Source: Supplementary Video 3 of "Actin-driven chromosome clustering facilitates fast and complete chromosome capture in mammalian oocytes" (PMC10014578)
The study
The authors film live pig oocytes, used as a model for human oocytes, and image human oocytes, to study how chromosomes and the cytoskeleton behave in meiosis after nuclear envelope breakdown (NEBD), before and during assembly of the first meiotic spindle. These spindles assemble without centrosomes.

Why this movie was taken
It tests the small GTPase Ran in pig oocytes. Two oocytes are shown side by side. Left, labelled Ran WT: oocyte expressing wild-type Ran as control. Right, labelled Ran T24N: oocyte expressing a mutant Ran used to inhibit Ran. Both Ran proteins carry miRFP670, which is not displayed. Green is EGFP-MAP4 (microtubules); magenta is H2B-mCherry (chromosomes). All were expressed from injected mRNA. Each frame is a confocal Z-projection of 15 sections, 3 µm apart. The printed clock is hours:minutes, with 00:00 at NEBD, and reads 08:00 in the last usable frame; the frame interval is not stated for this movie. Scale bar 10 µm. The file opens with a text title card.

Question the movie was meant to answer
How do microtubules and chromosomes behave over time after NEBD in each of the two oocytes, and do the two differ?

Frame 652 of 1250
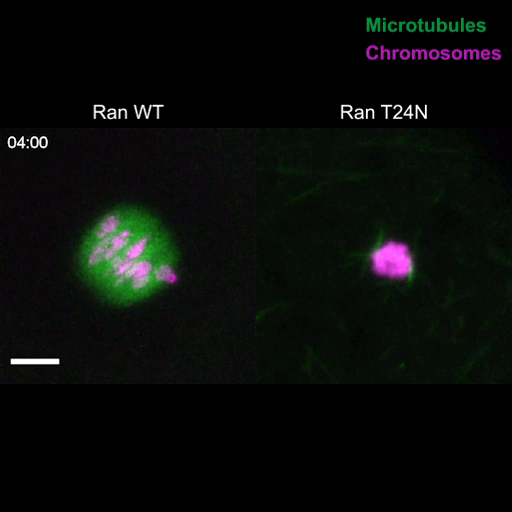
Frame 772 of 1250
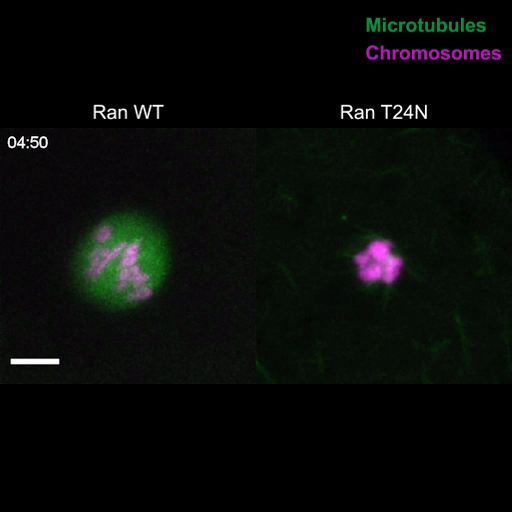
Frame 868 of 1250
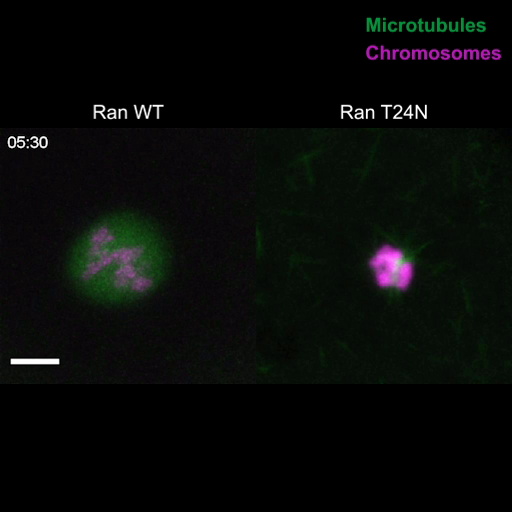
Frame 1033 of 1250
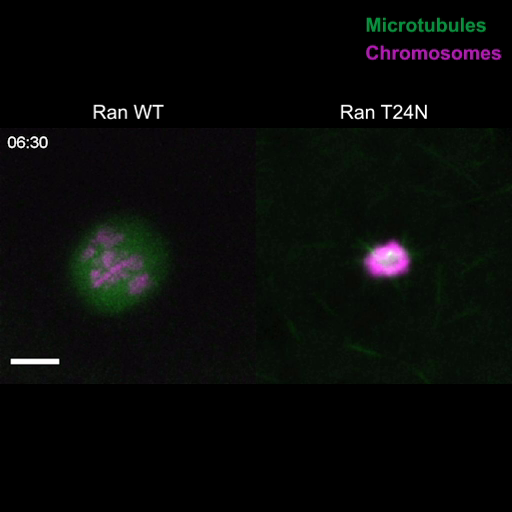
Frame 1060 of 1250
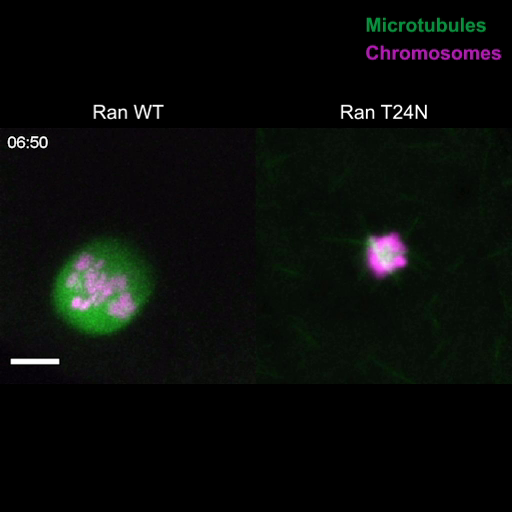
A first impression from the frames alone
In Ran T24N a chromosome rosette forms before microtubules fill its centre. The cluster becomes lobed from about 03:50-04:20 and a deep rosette at 04:40-04:50. EGFP-MAP4 enters a cleft at 05:20 and forms a bright core ringed by chromosomes from 06:00. In Ran WT, polymer first surrounds the clump, then fills it while bivalents move outward. The T24N arrangement is nearly the reverse: polymer is inside, and short fibres leave between lobes without dispersal. Inference: the lobes may be bivalents whose kinetochores face a small monopole-like array, or fibres threading between arms. Either would be a weakly Ran-dependent or Ran-independent assembly mode organised from the cluster interior.

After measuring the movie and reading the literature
Ran-inhibited egg still builds a small inner aster
In one pig egg with the Ran pathway inhibited, the clumped chromosomes open into a lobed shape and a small microtubule core then fills the centre, which most likely is the ordinary inner aster formed late and kept small, although only one of six comparison eggs on film shows the full sequence.

What cannot be tested comes first: there is one T24N oocyte on film, no kinetochore label, no depth and no measure of RanGTP. And one test came out against a simple "same as normal" reading: the full sequence appears in 1 of 6 comparison oocytes, 0 of 4 live pig ones.

The observation itself holds in 1 of 1 T24N oocyte. The cluster is smooth until 04:20 and lobed at 04:40 (solidity 0.97 to 0.90). Central green above the H2B-linked baseline is near zero until 04:30, 13 and 12 at 04:40-04:50, back to -0 and 5 at 05:00-05:10, then climbs from 24 at 05:20 to 135 at 07:30, while the outer chromosome zone stays at 3-13. The core starts in a side cleft and sits within 0.9 um of the centre from 06:00 to 07:40. Bleed-through cannot explain it; a cap seen in projection is unlikely but not excluded.

The "reverse of WT" claim does not hold for the pair shown. In T24N fibres lie on the surface from 02:50, before the lobes. In Ran WT all zones brighten together from 00:40. One other pig control, Video 2 part III, does go outside first, so controls vary.

How ordinary is an inner core? Human oocyte II, without T24N, becomes lobed and then carries a core inside a chromosome ring. Human I brightens centrally first, but in a smooth cluster without an H2B dip. Pig I and II fill more inside than at the edge, with polymer outside too and no lasting ring (not bleed-corrected). Fixed normal pig oocytes in Fig. 2a show a hollow rosette and, later, an inner aster among kinetochores. A review describes the human stage: a small aster within the aggregated chromosomes, chromosomes then displaced to its surface.

The source prints this oocyte's 07:20 core in Fig. 2d and reports late onset and small spindles for 31 T24N oocytes. It does not, in the passages read, describe lobing before the core.

Best reading, about 70%: the known inner aster, late and too small to disperse the chromosomes. A separate, weakly Ran-dependent inner assembly mode (15%) remains possible, because the tight lasting ring is seen live in pig only with T24N. Seen: timing and place in one oocyte. Untested: kinetochore direction, nucleation source, cause of the lobes. Sections with a kinetochore marker across graded T24N doses would decide.

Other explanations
(a) A distinct weakly Ran-dependent or Ran-independent mode organised from the interior: 15%. For: core grows for about 2 h under T24N; no live pig control shows the lasting ring (0 of 4). Against: same geometry in human II and in fixed normal pig Fig. 2a. T24N inhibits endogenous Ran, but residual RanGTP was not measured, so independence is untested. (b) Surface fibres gather into a cleft and only project as a centre: 10%. For: fibres are on the surface from 02:50; core begins in a side cleft; 3 um steps; H2B dip is shallow. Against: centred within 0.9 um for 11 time points. (c) Bleed-through or video colour compression: about 1%; explains the even green at 01:20-02:30, not a centre at 75-135 with an outer zone at 3-13. (d) Remainder, 4%: oocyte-specific or pre-NEBD chromosome arrangement. Surface microtubules pulling the cluster open is a possible cause of the lobes under any of these; untested.

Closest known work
Nearest opened: PMC7925012 (review, passages): in human oocytes a small aster forms within the aggregated chromosomes, mainly at kinetochores; chromosomes then spread on its surface with kinetochores inwards; assembly relies on Ran. Same arrangement; differs in species and active Ran. PMC10014578 (source, opened): same oocyte and core; rosette-then-core order under T24N not described. PMC10504452 (passages): human spindle microtubules polymerise from kinetochores via huoMTOC fragments; no T24N, no pig. PMC2556383 (only the matched abstract passage): RanGTP gradient dispensable for the first mouse spindle; no chromosome-ringed core. Primary human paper (reference 5 of the source) not found, not opened. Left as new: only the timing in one T24N oocyte, surface fibres, then lobing, then a lasting core.

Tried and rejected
A check: scale bar not detected (infinite areas) and the WT mask caught clock text in some frames; replaced by a check, with only the dim 07:50 frame kept from it. WT zones after 01:40 not used, because the chromosomes have dispersed. A check: only human II and pig I; a check extends to all five. A check: first pig rows before clustering (hull 948) and last rows of pig I and II segment a scale bar or text and are discarded; pig green there is not bleed-corrected, so small inside-edge differences are not used. Human cluster solidity does not mark lobing in human II (0.92-0.96 throughout that stage), so lobing there is judged by eye. My earlier claim that untreated oocytes in general pass through the same ring was too wide and is withdrawn.

